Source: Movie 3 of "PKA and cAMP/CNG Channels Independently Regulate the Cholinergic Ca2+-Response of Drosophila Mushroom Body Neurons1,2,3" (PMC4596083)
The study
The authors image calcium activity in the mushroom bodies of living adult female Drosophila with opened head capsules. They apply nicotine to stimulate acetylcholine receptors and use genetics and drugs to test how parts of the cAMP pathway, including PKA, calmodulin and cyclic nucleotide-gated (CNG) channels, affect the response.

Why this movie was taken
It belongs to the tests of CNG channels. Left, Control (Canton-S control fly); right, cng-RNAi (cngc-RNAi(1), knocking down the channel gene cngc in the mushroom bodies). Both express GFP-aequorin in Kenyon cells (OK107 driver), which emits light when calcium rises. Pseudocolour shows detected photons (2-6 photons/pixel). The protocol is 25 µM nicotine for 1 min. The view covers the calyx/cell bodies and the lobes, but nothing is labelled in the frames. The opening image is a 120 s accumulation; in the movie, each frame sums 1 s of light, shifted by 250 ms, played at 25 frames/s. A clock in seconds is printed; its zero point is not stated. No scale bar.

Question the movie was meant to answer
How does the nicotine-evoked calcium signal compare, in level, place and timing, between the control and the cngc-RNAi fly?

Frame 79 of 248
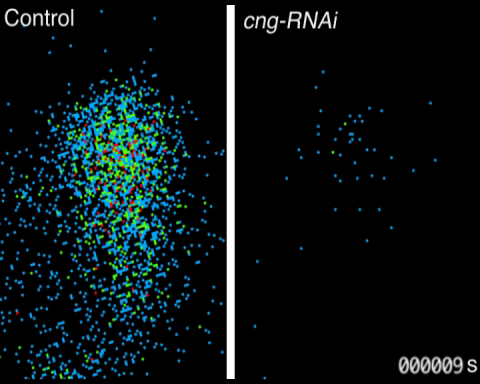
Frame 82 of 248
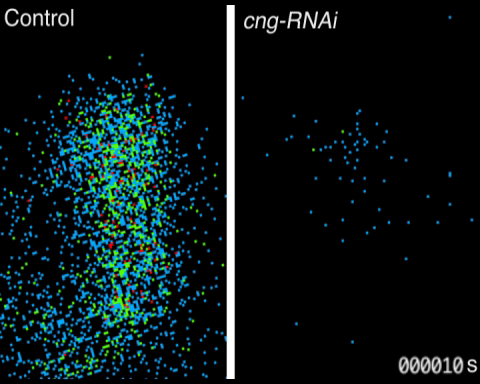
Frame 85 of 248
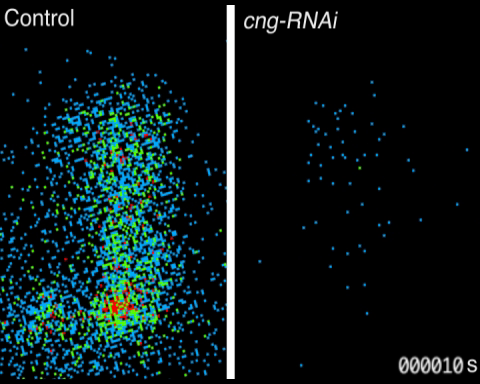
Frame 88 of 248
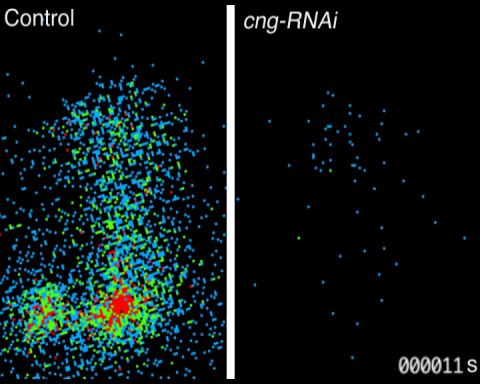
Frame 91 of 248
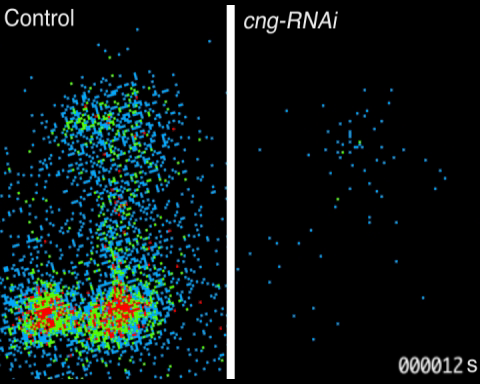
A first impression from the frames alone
Both genotypes hand activity from a site beside the peduncle to a site farther from it, later in the knockdown. The notes describe two spatially distinct calyx/cell-body phases only in the control: an early rounded domain over the peduncle entry, then a broader domain farther away from about 11-13 s. The cngc-RNAi fly seems to do the same. Its hits sit beside the peduncle up to about 16-17 s (frames 82-113). From roughly 19-23 s on they lie farther away and wider, where its 120 s sum is brightest (frames 163-248). In both flies the handover falls near the time lobe signal appears. The knockdown may therefore run the same spatial programme more slowly and weakly, not lack one step. One possibility (inference) is calycal dendrites first and cell bodies later, with CNG channels setting the gain and speed of the first stage. The different timing in the two flies argues against one fixed perfusion artefact, but brain movement or refocusing could mimic it.

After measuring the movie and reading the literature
Calyx-then-cell-body calcium sequence, later in one knockdown fly
In one control fly and one channel-knockdown fly, nicotine-evoked calcium light moves from a zone beside the stalk of the mushroom body to a zone farther away, about 8-10 seconds later in the knockdown; the paper already reports the two-step calyx and cell-body response.

Limits first: the movie has one control and one knockdown fly, no GFP landmark and no raw photons, so the anatomy and the effect of the gene are not tested here.

Kenyon-cell dendrites lie in the calyx, beside the peduncle, and the cell bodies lie farther out. In 2 of 2 nicotine flies in this movie, light moves outward between these zones. In the knockdown the mean position moved 14.7 +- 1.3 pixels, with the same direction in all 8 windows tried; a fixed map never gave more than 5.7. The switch falls at 13-14 s in the control and about 21-23 s in the knockdown, with an interval of 18-26 s for the latter.

Two maps, one fading as the other takes over, fit better than one map sliding, by 12-40 log-likelihood units at 25-38 s in the knockdown and more in the control. An earlier version of this test pointed the other way in the knockdown; the white divider had leaked into the templates, and masking it reversed the result after 20 s. In the control the medial-lobe tip stayed put, though its heel moved about 10 pixels, opposite to the calyx. Refocusing remains possible.

Some of the first claim shrinks. The knockdown signal looks wider later mainly because its centre fades; light at the sides hardly changes. Its outer band rises only from about 13 to 19 hits per frame, against 120 to 316 in the control. A persisting outer domain exposed by a fading inner one therefore explains part of the knockdown's handover.

The other movies add no repeat: their nicotine control is the same recording, and 0 of 2 other flies (IBMX, mC*) show a lasting outward move.

The source paper already gives the main result. It assigns the first component to the calyx and the second to cell bodies, and says cngc-RNAi(1) keeps two components, citing this movie. Fig. 6A shows the low hump and long shoulder in 11 flies. Figs 1, 2, 5, 6, 7 and 8 were opened. None maps the two components in a knockdown or gives a handover time.

That CNGC sets the speed is not established. The second cngc RNAi line has a single component peaking near 12-14 s. The nearest other papers opened (PMC1803028, PMC5960692) do not test CNG channels. What is left as new is a timing detail in one fly.

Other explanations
1. Brain movement or refocusing. For: no simultaneous GFP; the control's lobe heel moved from y 312 to 322 and x 118 to 110, and its peduncle x from 128 to 122, between 10.5 and 18.5 s; the knockdown peduncle centroid moved from y 220 to 231 (+-4) and its lobe centroid from x 348 to 307 as light redistributed. Against: these y movements are opposite to the calyx movement; the control medial-lobe tip stays at y 313-316; a rigid shift fits worse than two maps. Refocusing is not excluded. Likelihood 0.1.
2. Display threshold or counting noise. Against: brightness alone leaves y at 120.7; null maximum 5.7 px; background 0.5 hit per frame. For: added background can widen a weak map. Likelihood 0.03.
3. Inner light (calyx or peduncle) fades and exposes an outer domain active throughout. For: in the knockdown the side hits stay level and the outer band rises only from 13 to 19; narrowing the window to y<135 cuts the shift to 4.4 px. Against: the outer band still rises, and the total falls to 25 then returns to 43 hits per frame. Likelihood as the main cause in the knockdown 0.2; in the control 0.03.
4. The delay is fly-to-fly or drug-delivery variation. For: n=1 each; RNAi lines differ in timing (Fig. 6A-D); slow perfusion. Against: first rise falls at similar times, about 4-8 s; n=11 mean is also drawn out. Likelihood of a substantial part 0.5.

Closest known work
Nearest: PMC4596083 (source, opened): same calyx-then-cell-body sequence, and two components stated for cngc-RNAi(1). Left as new: only the spatial map and the about 8-10 s later handover in 1 knockdown fly.
PMC1803028 (opened, passages): same probe and OK107; nicotine raises calcium in calyx and cell bodies, then in the lobes up to 15 min later; different second phase, no CNG test.
PMC5960692 (opened, passages): odour-evoked prolonged responses are commoner in Kenyon-cell bodies than dendrites; different stimulus, no CNG test.
PMC9075734 (search listing only): CNGL knockdown, locomotion and hypoxia.

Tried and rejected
Dot counting by connected components lost merged dots at the control peak; pixel-area counts used instead. KS tests in a check used connected components, so control values there undercount bright periods. First template fits were contaminated by the white divider at x 226-234; in a check a rigid shift then fitted the knockdown better than two maps by 10-40 units. With the divider masked this reversed after 20 s; before handover a rigid shift fits slightly better, by up to 3 units in the knockdown and 9 in the control. Movies 1 and 2 rejected as control repeats. Searches found no second report of the sequence under CNG knockdown.

